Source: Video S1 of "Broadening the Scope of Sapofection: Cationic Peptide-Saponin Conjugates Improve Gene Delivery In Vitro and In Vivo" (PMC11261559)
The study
The authors attach the plant saponin SO1861, used to help cargo leave endosomes, to lysine-rich peptides through an acid-sensitive linker. The peptides pack plasmid DNA into nanoparticles (nanoplexes), which are tested for gene delivery in cell lines and in mice.

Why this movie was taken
It follows one targeted SO1861-nanoplex over time in Neuro-2a mouse neuroblastoma cells. The nanoplex holds the plasmid NP-eGFP, packed with 70% targeting peptide pepY and 30% SO1861-carrying peptide K16CPEGeq0.5. Single panel: brightfield (grey) with green fluorescence laid over it. Green reports eGFP made from the delivered plasmid; the nanoplexes themselves are not labelled. The paper does not explain the yellow in the overlay; it may be the display of very bright signal. Live-cell imaging microscope (CytoSMART Lux3 FL). The printed clock runs from 0 to 2 days; frames are probably about 15 min apart (inferred from the frame count). Clock zero is presumably near nanoplex addition. Scale bar 200 µm. No untreated control is shown.

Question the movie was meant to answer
Do cells given this nanoplex express eGFP, and if so when, in how many cells, and how does this and the cell cover change over time?

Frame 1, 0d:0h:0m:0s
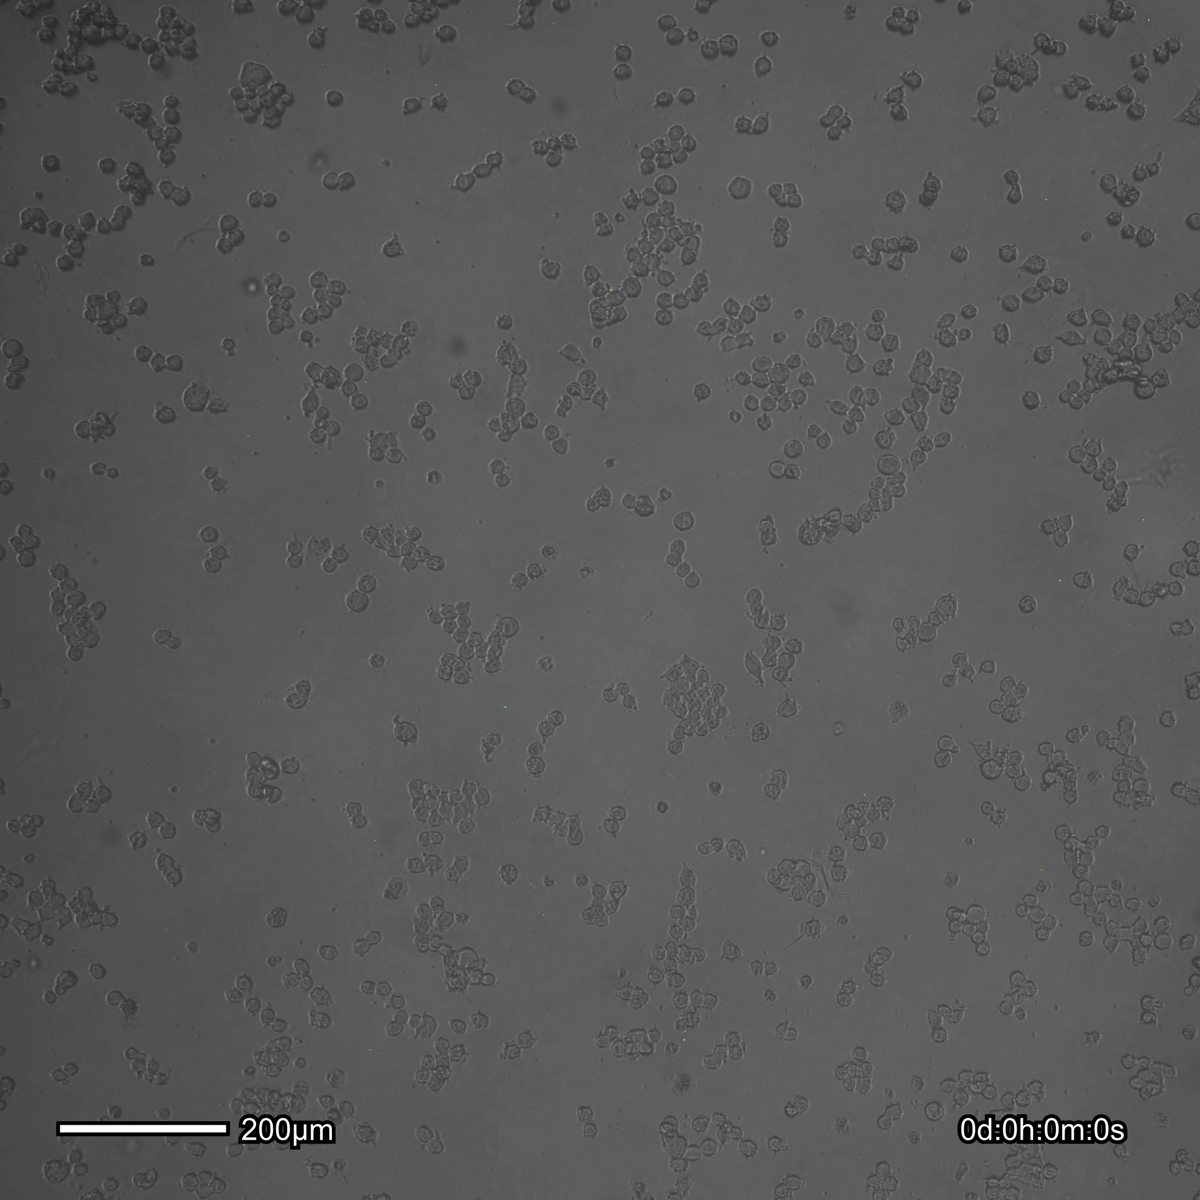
Neuro-2a neuroblastoma cells are about to be asked whether they can turn a delivered plasmid into protein. The lysine-rich peptides hold the DNA in a positively charged particle; pepY is meant to help it bind and enter cells, probably by endocytosis. Most DNA taken up this way is normally lost to lysosomes. As the endosome acidifies, the linker should break and free SO1861, which is thought to weaken the endosomal membrane and let DNA out. The plasmid must then reach the nucleus, which in dividing cells is often easiest when the nuclear envelope breaks down at mitosis, before eGFP can be transcribed, translated and folded. The reporter therefore reads only the end of this chain; uptake and escape are invisible here.

At clock zero no cell shows convincing eGFP, as expected if the particles have just been added; the few pinpoint signals, far smaller than a cell and some lying on bare substrate, are more likely detector noise than expression. The cells are mostly round and lie singly, in short chains or in small clusters, with only a few showing short pointed processes. They probably attached recently and have spread little. Wide bare areas leave ample room for growth, so later changes in cover can report proliferation, spreading or loss.

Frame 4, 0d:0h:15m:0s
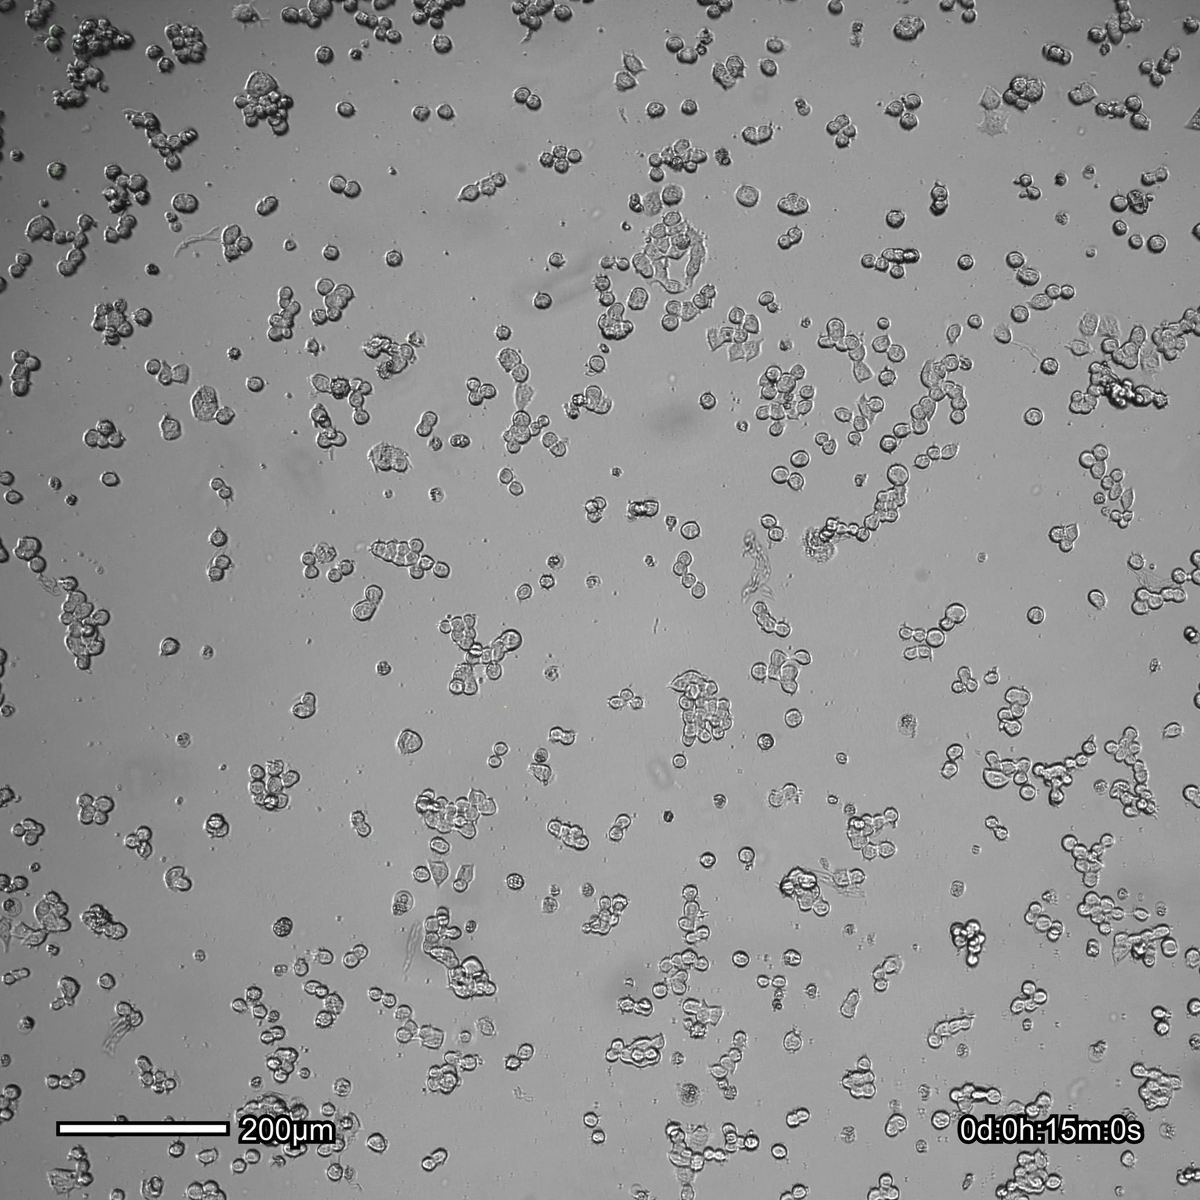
Fifteen minutes in, the cells show no convincing eGFP, which fits the biology. Particles probably still have to bind, enter and leave endosomes, and even a plasmid already in the nucleus would usually need hours to yield enough folded eGFP to see. Darkness now therefore says nothing about whether delivery is working. A faint speck in one rounded cell is no stronger than the noise at clock zero.

Most singles, pairs and clusters keep the same neighbours, so there is no wholesale detachment or clear rise in cell number. The much brighter, sharper image reveals thin, flattened margins and fan-like processes on a minority of cells. Some were already faintly present, including one long process beside a small cluster, so my first note probably underestimated spreading. The ragged outlines of some clusters could reflect membrane ruffling or early stress, but the change in image sharpness prevents reading them as a nanoplex effect.

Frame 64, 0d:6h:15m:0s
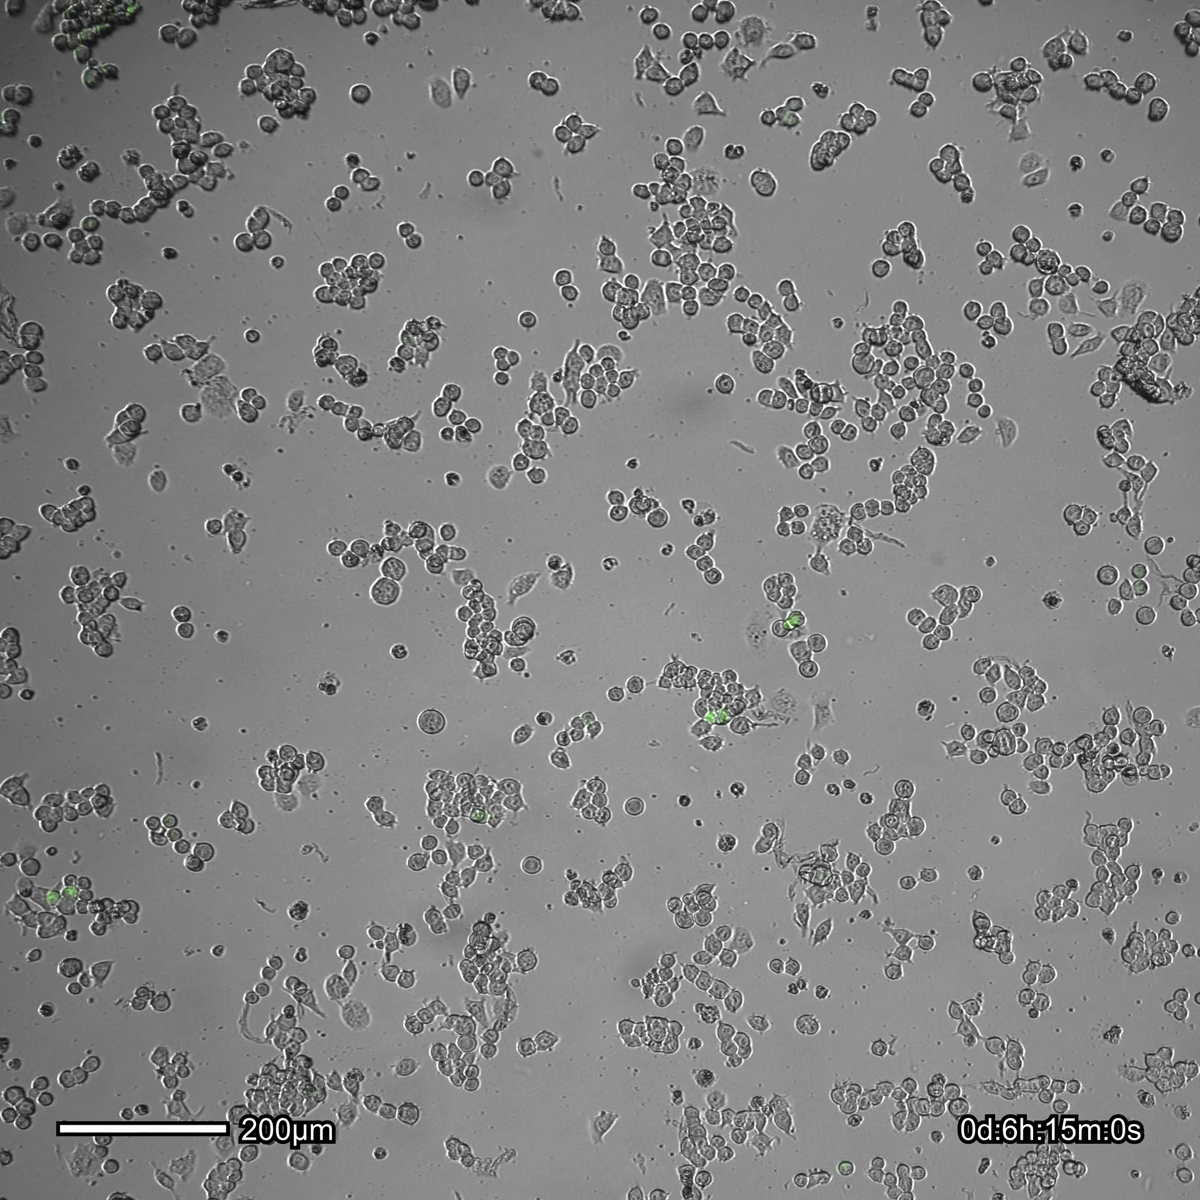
A few cells have now completed the whole delivery chain, so some plasmid must have escaped degradation, reached a nucleus and been transcribed and translated. Roughly a dozen cells carry eGFP, most of it weak, with the clearest signal in the central clusters and in two neighbours in a cluster at the left edge. A central cluster shows it faintly from about 5 h; most others appear in the last hour. A faint tint over many cells in the poorly lit upper-left corner has been there since 15 min, too early and too uniform to be expression.

Mitosis seems to open the way. At least four faintly lit pairs trace back to single large, round, dark cells that split in two between about 4.5 and 5.25 h, 1 to 1.5 h before both daughters light up alike. In HeLa and U2OS cells, transfected plasmid enters as the nuclear envelope re-forms, and expression follows only after mitosis, typically 2-5 h after the chromosomes separate [PMC8776997]. Plasmid probably reached these nuclei the same way, although the movie does not show DNA. Most neighbours stay dark, so dose and endosomal escape must matter too.

Divisions lift cell number by perhaps 15%. The cells also gather into larger clusters and chains, and more flatten or extend processes. Scattered dark, shrunken cells are probably dying or dead; without an untreated control the cause is unknown.

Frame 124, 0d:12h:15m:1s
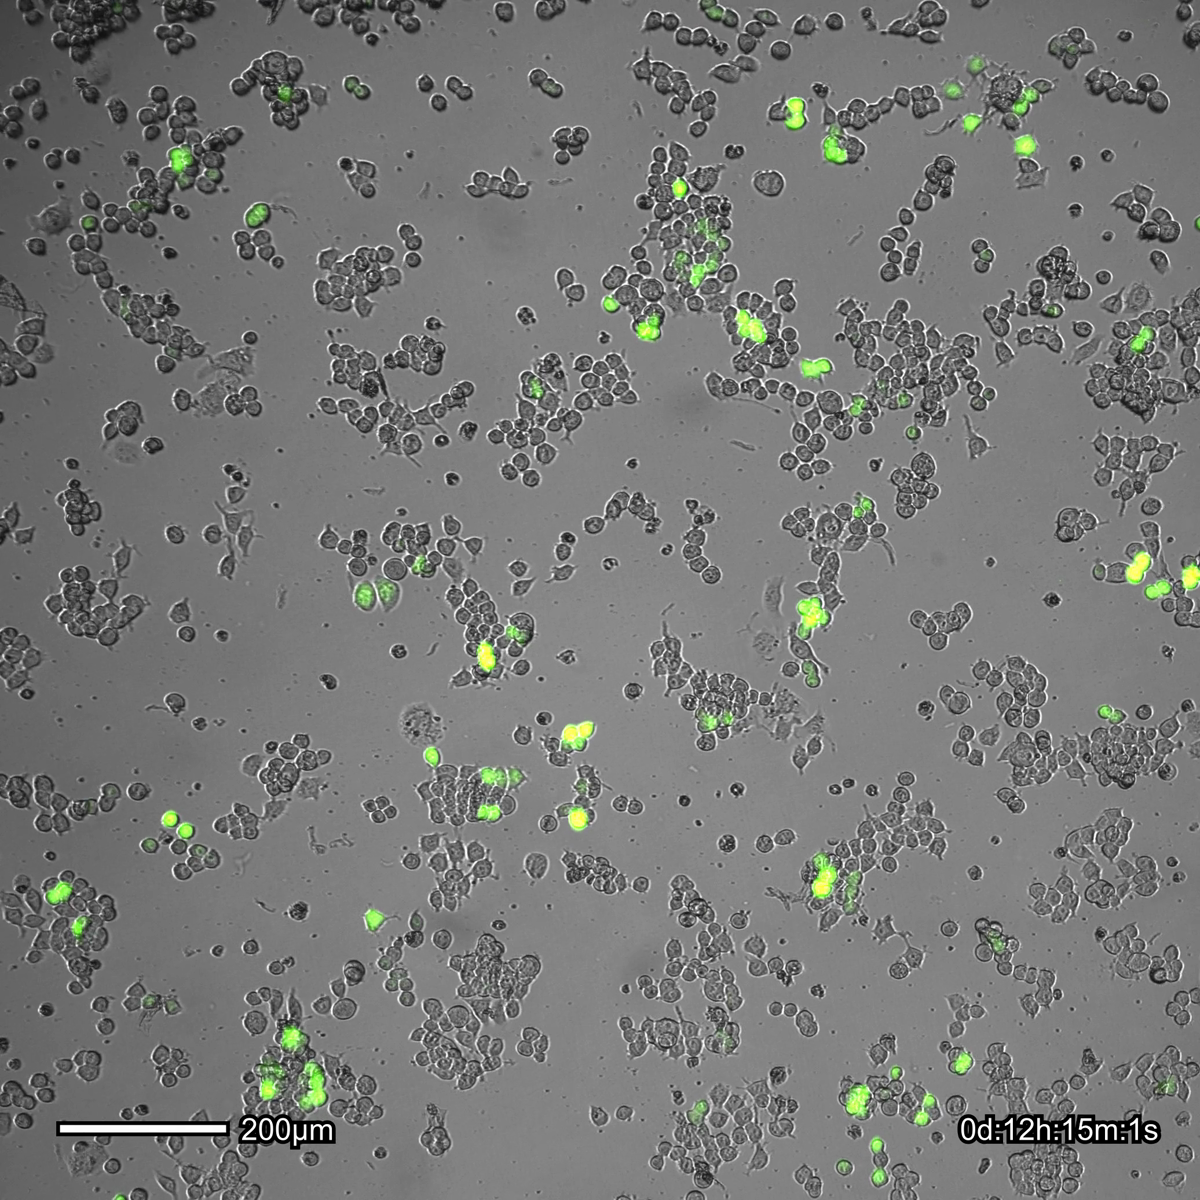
More cells are completing delivery, while cells that started earlier keep accumulating eGFP, a stable protein. Positive cells rise from about a dozen to a little over a hundred, still only 5-7% of the culture. Recruitment runs through the whole interval. At about 8.5 h every lit cell dims at once, together with the corner tint and fixed noise points, so this dip comes from the imaging and hides weak cells for a while; it is not a biological pause.

Expression builds fast once it starts: one newly divided pair left of centre goes from barely visible to strong within an hour and stays evenly matched. The two cells beside it, daughters of another division at about 4.5 h, light up half an hour later and stay dimmer, so plasmid load probably differs between lineages. Elsewhere a cell splits at about 9 h and both daughters light up by 11.25 h.

Mitosis is not sufficient, since a cell near the right edge divides at about 7 h and both daughters are still dark more than an hour later. It may not be needed shortly beforehand either: one cell in the lower left brightens weakly after three hours without dividing.

The yellow in the brightest cells probably marks display saturation. Some positive cells are spread with processes, so expression is not confined to rounded or dying cells. Cell number rises by roughly an eighth as clusters reorganise.

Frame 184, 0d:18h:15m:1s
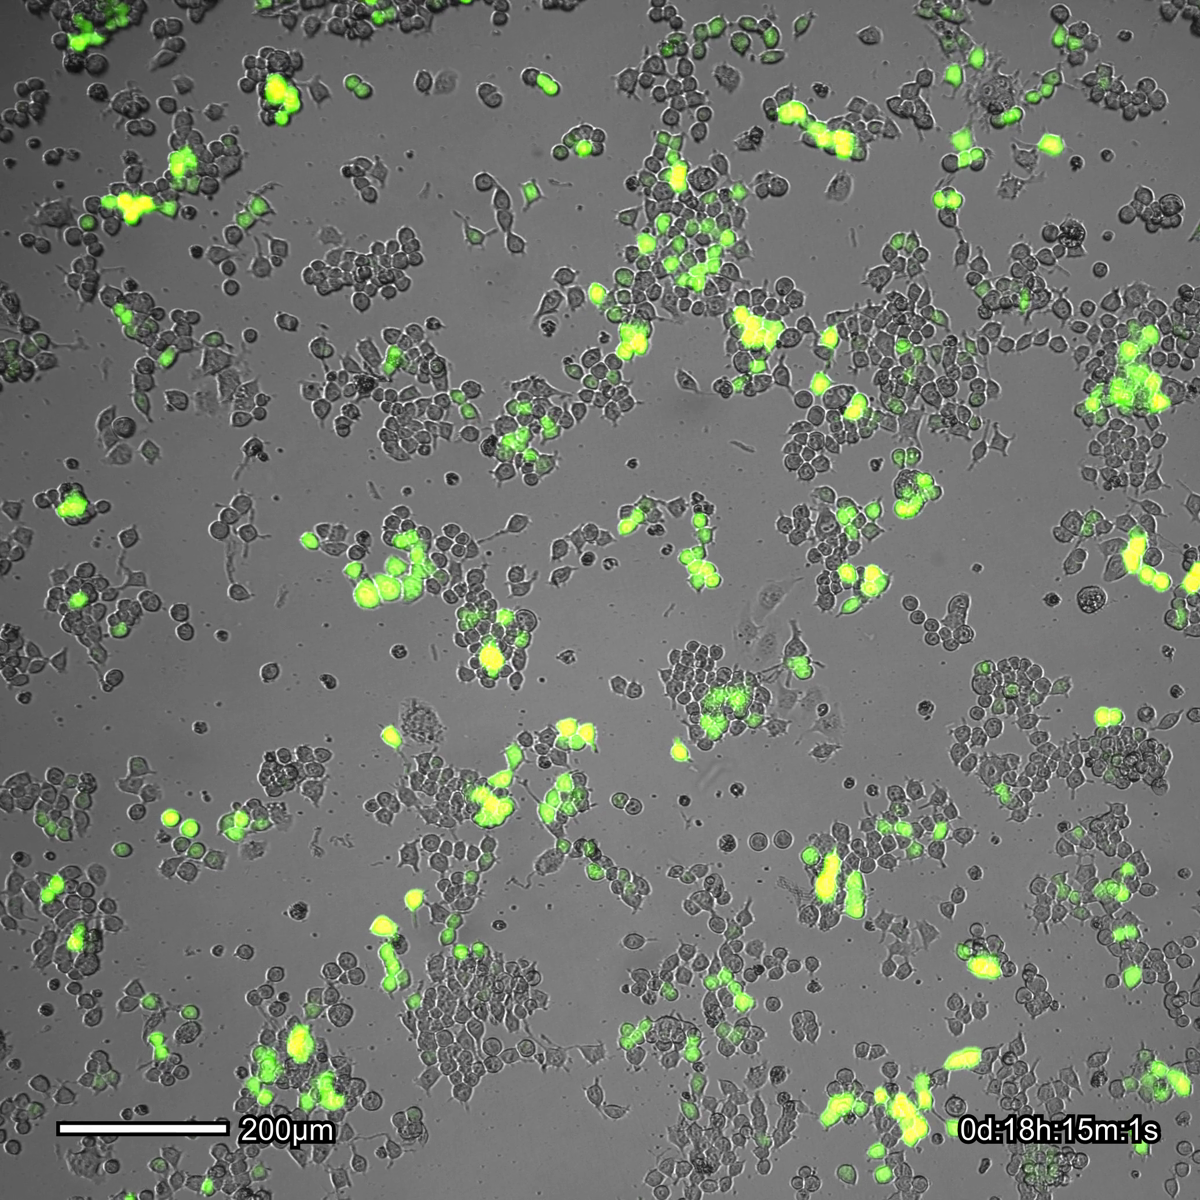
Delivery is now succeeding in many more cells, and established expressers keep making eGFP faster than they lose or dilute it. Positive cells roughly triple, from a little over a hundred to about 350-440, or 15-19% of the culture. Recruitment continues throughout but is most conspicuous from about 16 h, when neighbours in previously dark groups light up together, as in the short chain right of centre and the large right-edge cluster. Neighbouring cells may have received similar particle doses, or sisters may share plasmid; spread of eGFP itself between cells is less likely. The many dim cells probably started recently or hold few active plasmids.

Some large clusters stay almost entirely dark, so delivery remains patchy. Two rounded lit cells at lower left, the daughters of one of the early divisions, barely move or change shape, whereas other expressers migrate or spread, so expression does not require one healthy-looking state. Many clusters become broader and flatter, and cell number rises by about a fifth, so proliferation as well as spreading adds to the cover. That argues against widespread acute toxicity.

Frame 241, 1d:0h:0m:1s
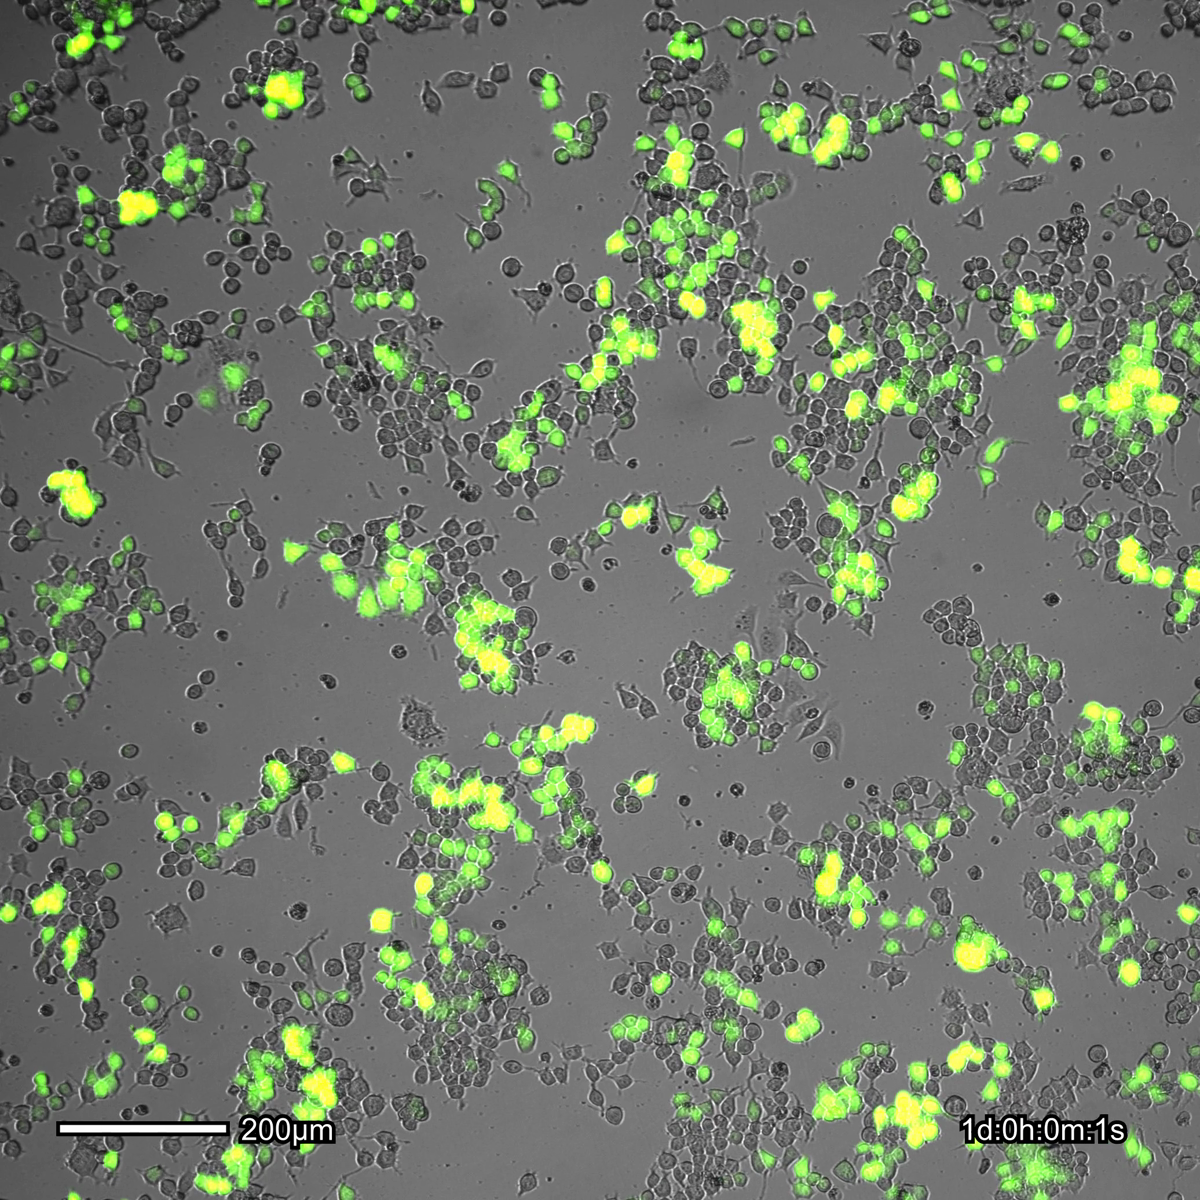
Recruitment is now broad. Cells still bring new plasmids into expression a day after the start, while established expressers keep adding eGFP. Positive cells roughly double, to some 600-900, about a quarter to a third of the culture, rising fairly steadily rather than in one burst. Previously dark groups gain positive cells, including one in the upper left and, more weakly, the large cluster below centre. That weakens my earlier reading of dark clusters as missed by delivery: many of their cells were probably just late, through slow endosomal escape or waiting for mitosis. Division of already transfected cells adds some positives, but total cell number rises only about a sixth in these hours, too little to explain a doubling.

In the cluster left of centre, eGFP spreads from a few cells to most of the group. Saturated cores hide any further rise there. One bright cell below centre trails a long process, then shortens it and moves on, so strong expression leaves adhesion and motility intact. By now the culture holds nearly twice as many cells as at the start, so most cells are cycling despite the treatment, although dark, shrunken cells persist.

